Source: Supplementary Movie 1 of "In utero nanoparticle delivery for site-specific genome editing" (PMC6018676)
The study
The authors inject biodegradable polymer (PLGA) nanoparticles into fetal mice, either into the vitelline vein or into the amniotic cavity, and examine where the particles go, whether delivery is safe, and whether particles carrying peptide nucleic acids and donor DNA can edit a β-thalassemia mutation.

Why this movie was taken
It documents the intravenous delivery method. A glass micropipette (tip about 60 µm) on a pneumatic microinjector is used to inject the vitelline vein of a wild-type C57BL/6 fetus, with the uterus of the anaesthetised mother exposed; the matching figure still gives the age as E15.5. The particles, about 200 nm across, carry the fluorescent dye coumarin 6 (green) and no editing cargo; the stated volume is 15 µl at 9 mg/ml per fetus. Single-panel fluorescence stereomicroscope view. The cyan inside the pipette is not explained; it may be signal saturation. No clock or scale bar is visible in the frames supplied, and the frame interval is not stated.

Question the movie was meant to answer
Where does the fluorescent suspension go during an injection aimed at the vitelline vein?

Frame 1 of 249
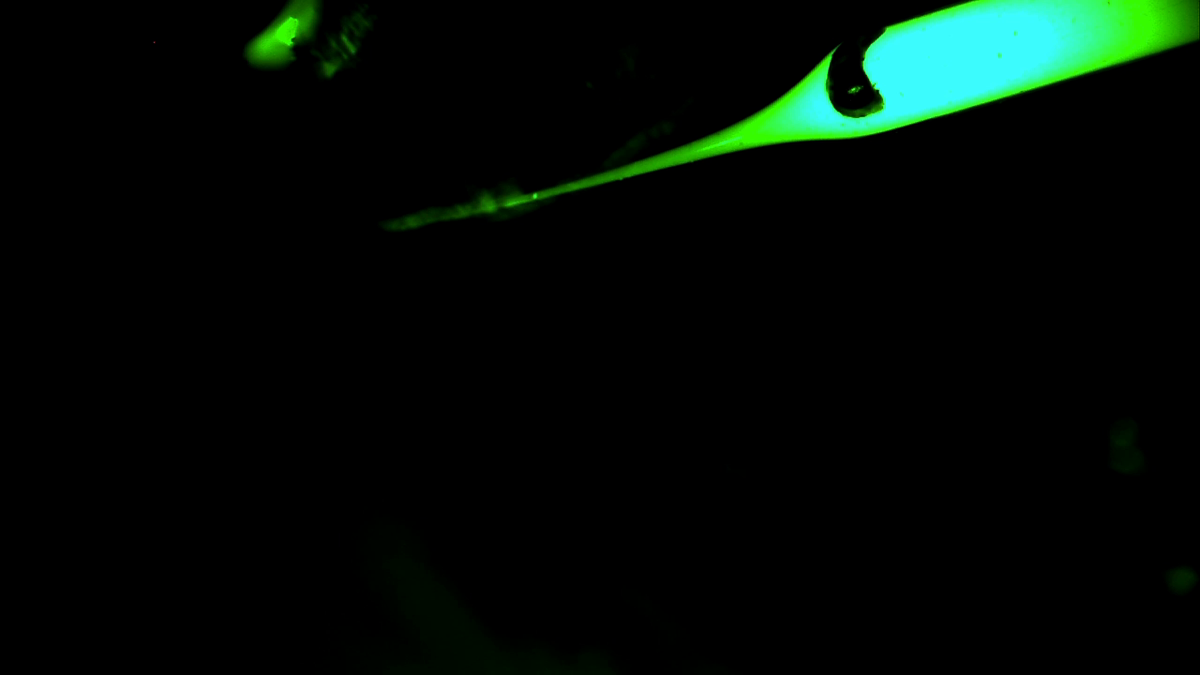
The fetal mouse's vitelline circulation is the delivery route here. Vitelline veins drain the capillary plexus of the visceral yolk sac and carry blood into the fetus. From other work, this blood reaches the liver first, through the portal circulation (PMC10245746), and then the general circulation through the liver and the ductus venosus (PMC13142468). The fetal liver is the main blood-forming organ at this stage, so this route suits an editing therapy for β-thalassemia. The injection tests whether a suspension of roughly 200 nm particles enters that flow. Within a vessel, particles should be swept along as a branching, vessel-bounded signal; a missed or torn vein should instead leave a spreading pool in the membranes or surrounding fluid.

At this moment the fetal vessels show no labelled tree. Coumarin 6 is concentrated in the loaded pipette and its tapering shank. A fuzzy, uneven segment continues past the point where the narrow glass column can be followed and is slightly wider than the shank, and a very faint track lies beside the shank. These could be suspension already inside the vessel around the tip, or residue clinging to glass and membranes. The weak patches elsewhere could be earlier spill, reflected light or tissue autofluorescence. Because only fluorescence is visible, the vein wall and fetus cannot be outlined, so this frame cannot show whether the tip is already inside the vein. It serves as the baseline before visible delivery.

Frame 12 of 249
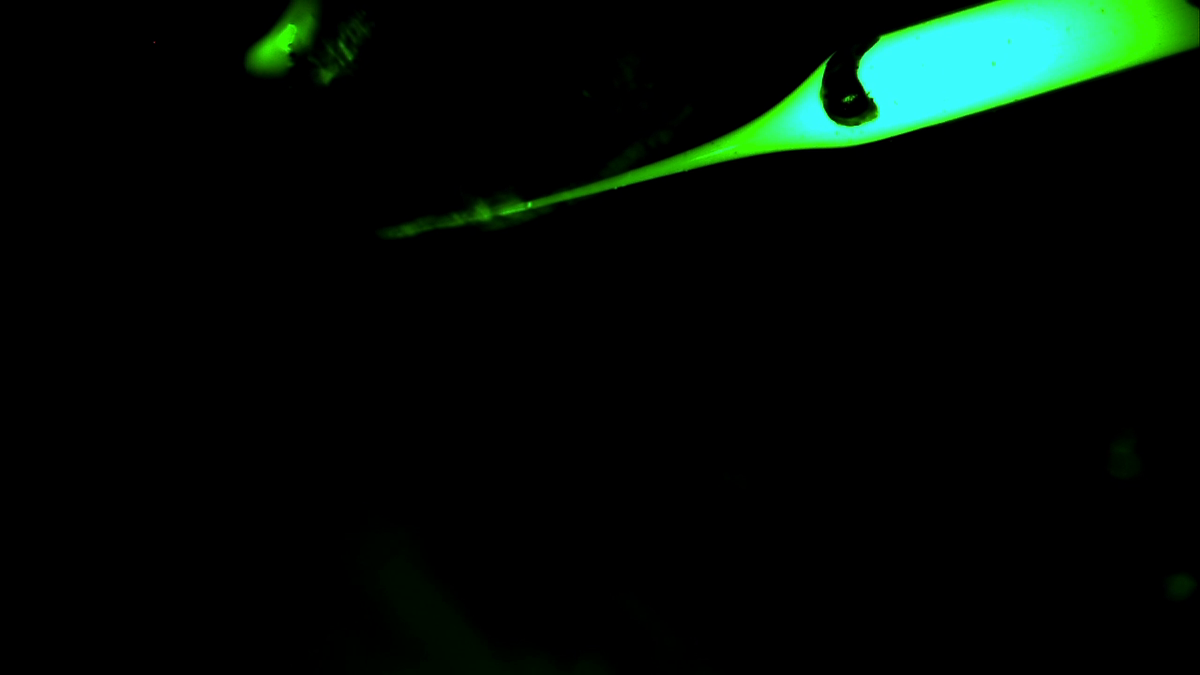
The fetal circulation has taken up little or no further suspension. No pool or new branch appears beyond the pipette. The faint track beside the shank was there from the start and looks much the same, and the fuzzy distal segment brightens only slightly. Coumarin 6 remains concentrated in the barrel and shank.

The pipette and the distant patches shift gradually in much the same direction, which suggests that the whole preparation is moving slightly, perhaps through handling or the mother's breathing. The glass also edges forward a little along its axis relative to those patches, as an operator would do when positioning the tip, while the end of the distal segment hardly advances with it. The movement is too small to show that the tip has pierced the vein. A small amount carried off quickly by blood could go undetected, so the vein's response to injection remains untested.

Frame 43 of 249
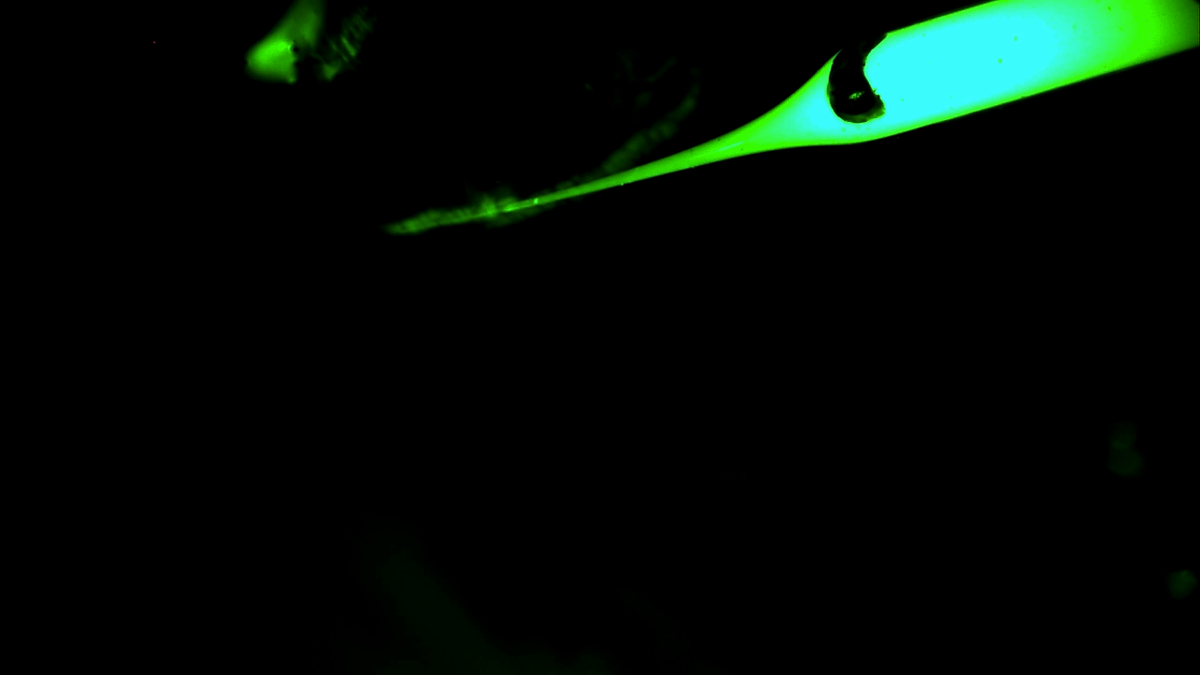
The vitelline circulation is probably beginning to receive the suspension. A narrow, gently curving track beside the pipette shank strengthens gradually over the interval, and fainter strands appear near its far end. The fuzzy segment around and beyond the distal shank brightens too, and in all the labelled area outside the pipette grows by about two fifths. The distant weak patches low in the field stay the same, so a general rise in exposure is unlikely. No pool spreads into the dark surroundings, as an obvious leak would be expected to do.

This confined, elongated pattern fits particles entering a yolk-sac vessel, with blood diluting them well below their concentration in the pipette. The thin part of the shank brightens by roughly a quarter over the same time, which could be fresh suspension moving down toward the tip. Leakage along a membrane fold, or glass and tissue coming into focus together, remains possible, and flow direction cannot be read without a clear advancing front.

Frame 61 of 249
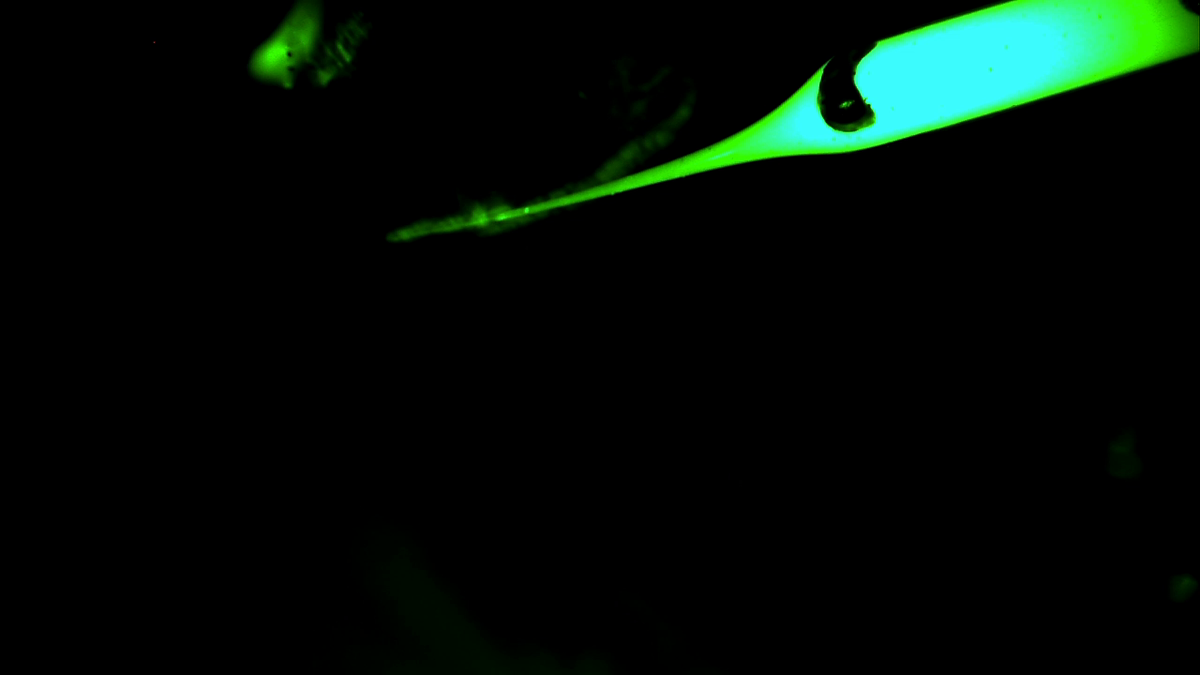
The vitelline circulation shows no further filling over this interval, and the labelled column beyond the tip draws back a little. The curving track and its faint strands neither brighten nor lengthen, no vascular tree appears, and no pool spreads into the surroundings. Blood carrying a sustained particle stream should have extended the labelled path, so delivery has probably stalled, and the track may be a vessel holding stagnant particles or earlier spill on the yolk-sac membranes.

The main event is mechanical. The glass edges forward by about a tenth of the barrel's width, and the collar around the shank and most of the nearby track go with it, so the tissue here is coupled to the pipette. The far end of the distal segment does not follow: between about frames 52 and 58 it falls back relative to the glass while nearly keeping its place in the tissue, and the segment becomes shorter and dimmer. A coat of residue fixed to glass should have moved with it, so this favours suspension lying in a vessel, perhaps pushed back by blood. A tip pressing into the wall and tilting out of focus would look similar, so puncture cannot be confirmed.

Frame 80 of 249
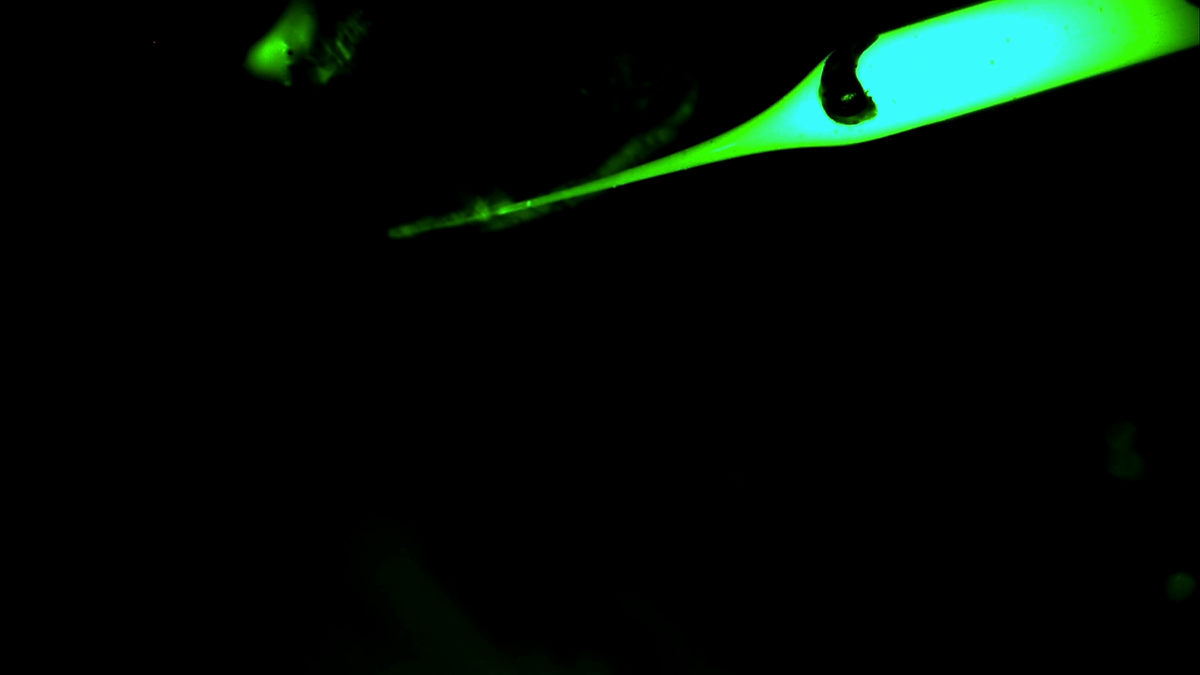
The vitelline circulation takes up no more suspension, and the little label near the tip fades somewhat. The distal segment loses roughly a third of its signal by about frame 79 and shows no clear recovery, while the curving track and its fainter strands keep about the same extent. No branching vessel pattern appears beyond the tip, and no pool of coumarin 6 spreads across the membranes. If this label is in a vessel, blood is probably washing out or diluting a small amount that is not being replaced; a slight tilt of the tip out of focus would also dim it. Spill lying still on the membranes remains possible for the track.

The pipette, its fuzzy collar and the nearby track drift one way and then back past their starting position. A tip held by tissue could behave this way, but so could small hand adjustments or the mother's breathing. The dark, bubble-like inclusion stays in place within the glass, but it may be stuck and so says little about outflow. Vessel entry remains unproven.

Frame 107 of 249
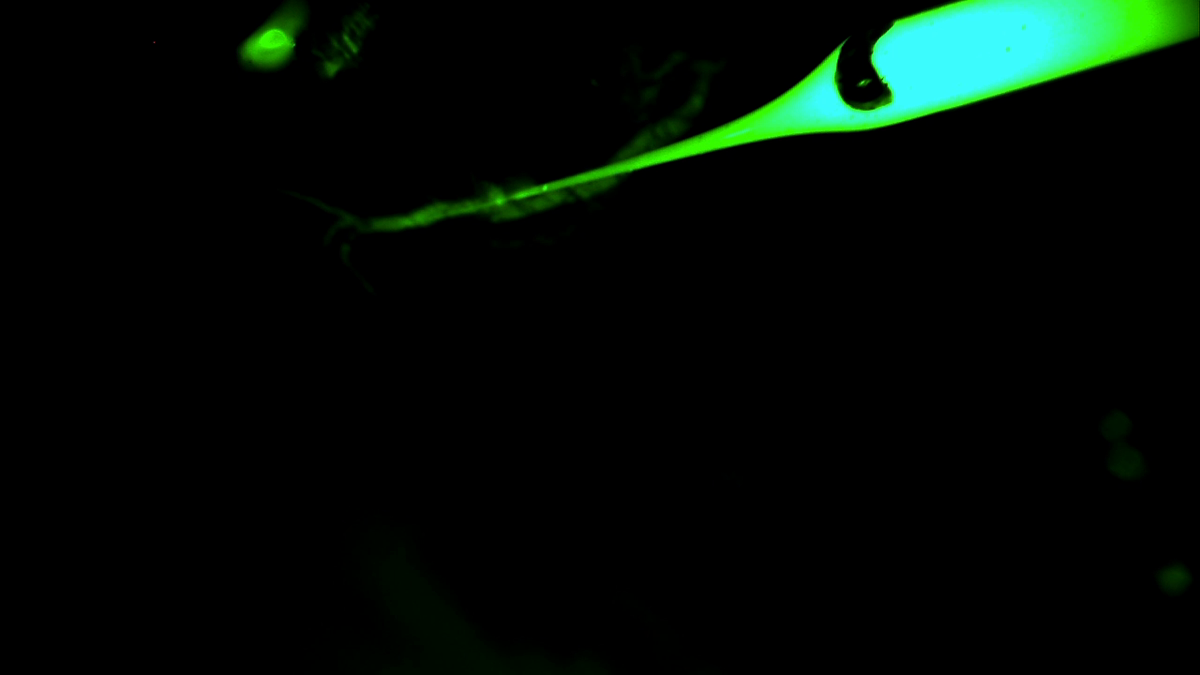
The vitelline circulation now appears to be taking up the suspension. After a long, nearly static stretch, the pipette draws back along its axis from frame 104, and from frame 105 coumarin 6 runs out beyond the old end of the distal segment and outlines fine branches. The label goes farther into the tissue while the glass moves the other way, so the new signal is probably fluid in a vessel rather than glass moving forward. The withdrawal, by about a quarter of the barrel's width, may have freed the opening from the vessel wall, but this is a guess from the timing.

The track beside the shank strengthens too and now seems to connect with the distal segment, while finer strands appear around it. Filling on both sides of the tip suggests that injection pressure is driving particles along the vein and perhaps backward into its yolk-sac tributaries, although flow direction cannot be read. The labelled area doubles in four frames in a narrow, branching pattern, which argues against a spreading leak; a focus change could add to it. The earlier track now looks more like a partly filled vessel than stationary spill, since it responds together with the new branches. Arrival in the fetus itself is not shown.

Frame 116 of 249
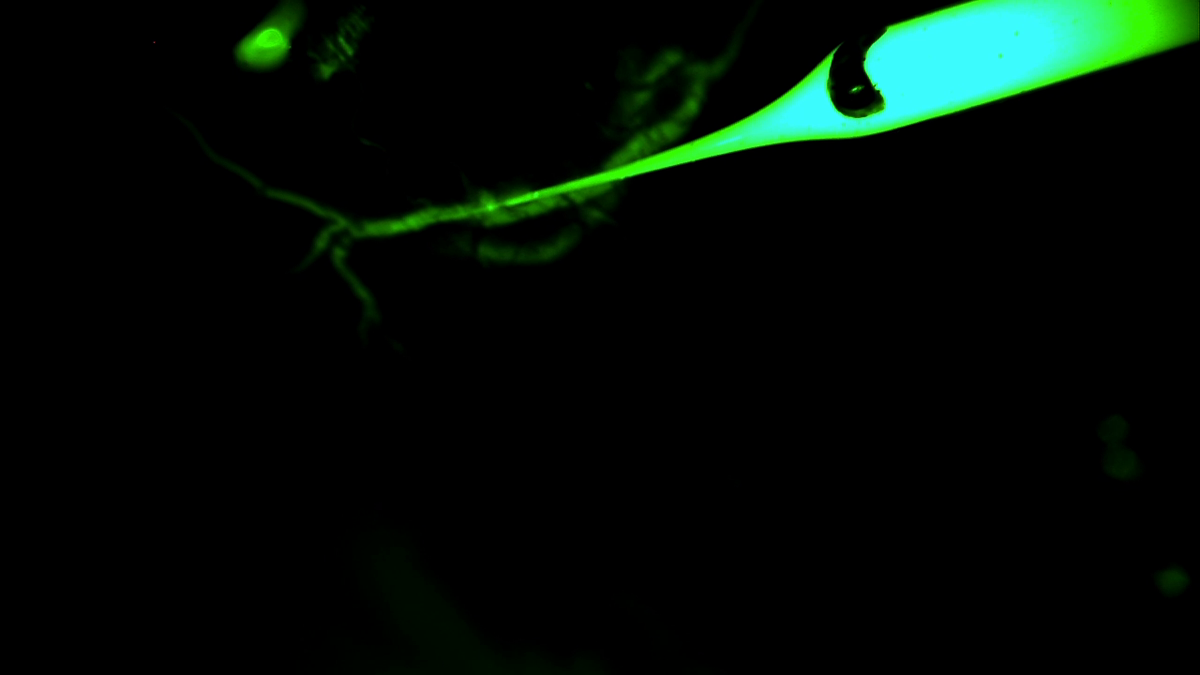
The vitelline vessels are now filling as a connected tree, the strongest evidence so far that the suspension is inside the vasculature. Coumarin 6 lengthens the fine branches beyond the tip, mostly by frame 111 and then more slowly, while a curved side vessel appears near the shank. The track on the pipette side also brightens, and by frame 116 a thin extension continues from its far end. The distant weak patches stay steady and no pool spreads, arguing against an exposure change or a large leak.

The labelled fronts advance outward into narrowing branches, so direction can now be partly read, beyond my frame 107 note. Normal venous blood would run from such branches into the trunk, so injection pressure is probably pushing particles backward into yolk-sac tributaries. An arterial branch filling in its normal direction would look similar. The slowing may reflect opposing blood flow, rising resistance or dilution. Delivery into the fetus remains unshown.

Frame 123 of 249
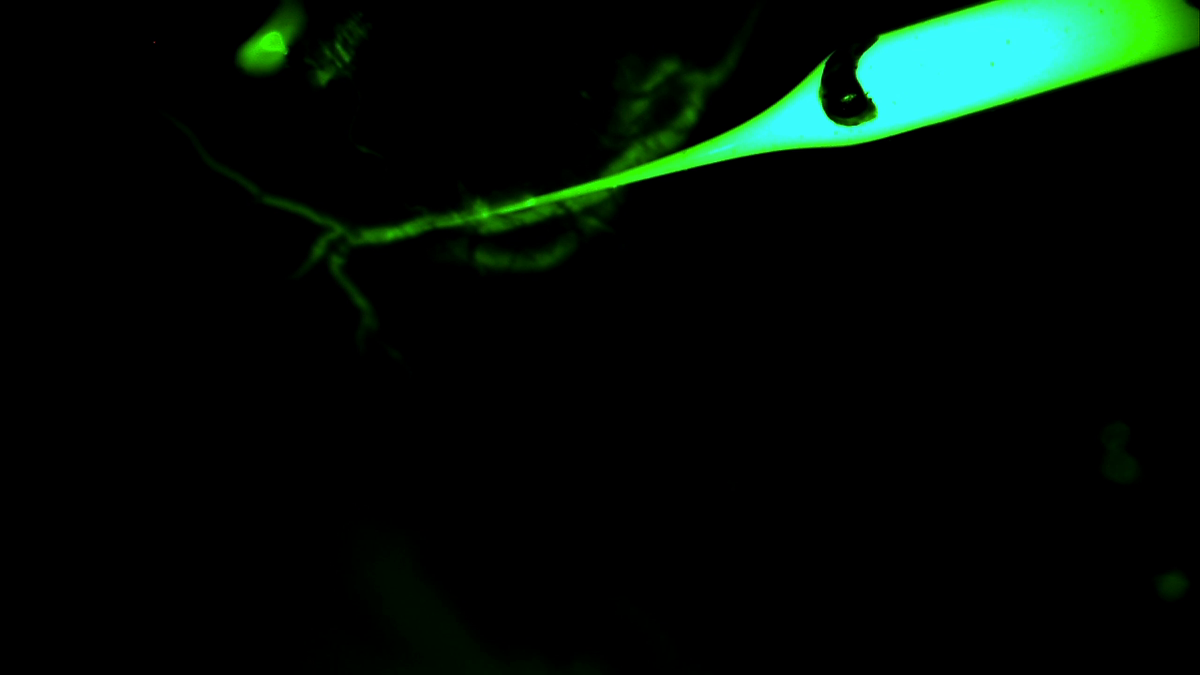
The injected vessels stay filled but take up little more suspension, so the rapid filling phase has given way to near-standstill. The fork and side vessel keep about the same brightness, and only the faint ends of two fine branches beyond the tip seem to reach slightly farther. The labelled column is probably close to balance between injection pressure and the resistance or blood pressure in these narrow branches. The filled branches do not clear, so either the pipette is still replacing particles lost to flow, or blood here is moving slowly.

The vessel fork shifts sideways along with the pipette, while the weak patches farther away share mainly the downward drift. This suggests that the tip is lodged in or gripped by the vessel, supporting cannulation, although the glass could simply be dragging the membrane. With no visible pool, a large leak remains unlikely. Passage toward the fetus is still not shown.

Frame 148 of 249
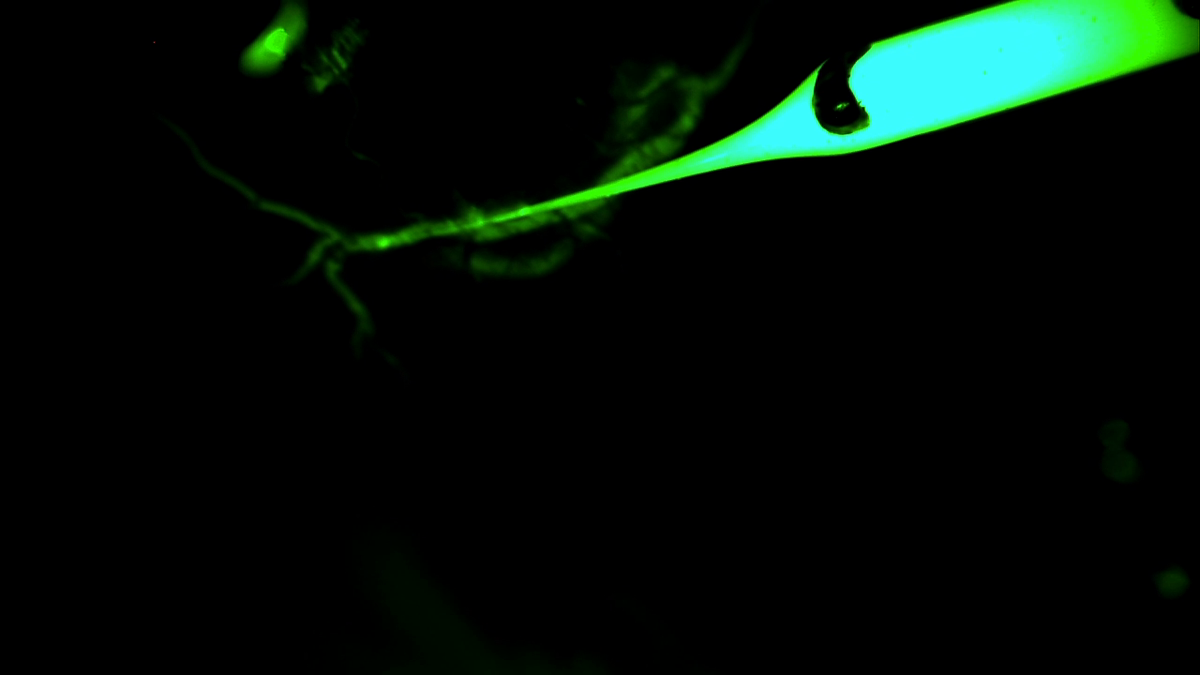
The labelled vessels hold their contents almost unchanged, so net filling has probably stalled. The fork, fine branches and side vessel neither extend nor clear, and no pool forms. Brisk blood flow without replacement should wash the particles out. Blood in this segment is therefore probably nearly stagnant, perhaps because the pipette obstructs the vein, or slow injection is balancing washout.

The one local change is a compact bright spot in the trunk just before the fork, which emerges by about frame 131 and then persists in place. It could be particles collecting where the vessel narrows, or concentrated suspension at the pipette opening. A tip tilting into focus would look similar, so it does not prove renewed injection.

The fork again moves with the glass while the distant patches barely share that motion, which further supports a tip lodged in the vessel or gripping its wall. Passage toward the fetus remains unshown.

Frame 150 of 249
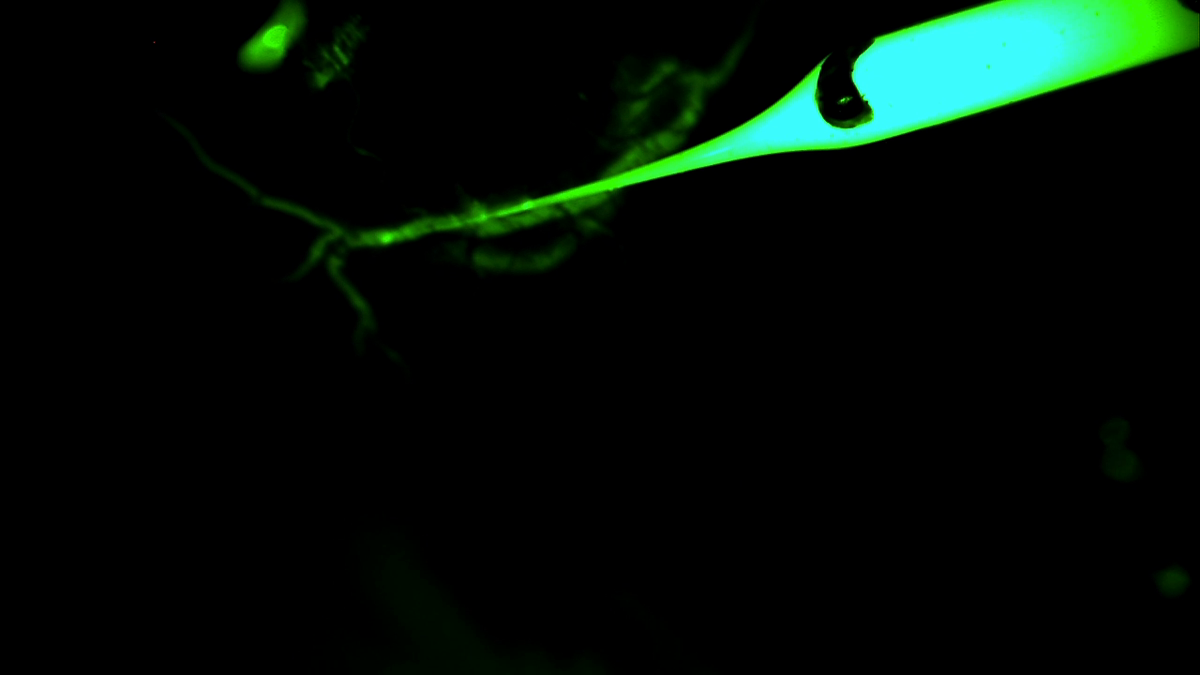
The labelled vessels neither gain nor lose visible suspension over these two frames, so the stall continues. The fork, its fine branches and the side vessel keep the same reach and brightness, the compact bright spot stays in the trunk just before the fork, and no coumarin 6 pools outside the vessels. The interval is too short to distinguish stagnant blood from slow injection balanced by washout.

The only change is a small shift in which the fork and bright spot follow the pipette, while the weak patches on the far side of the barrel barely move. This agrees with the tip being held by the vessel, but adds little, since glass dragging the membrane would look the same. The bubble-like inclusion moves with the glass and gives no sign of bulk outflow.

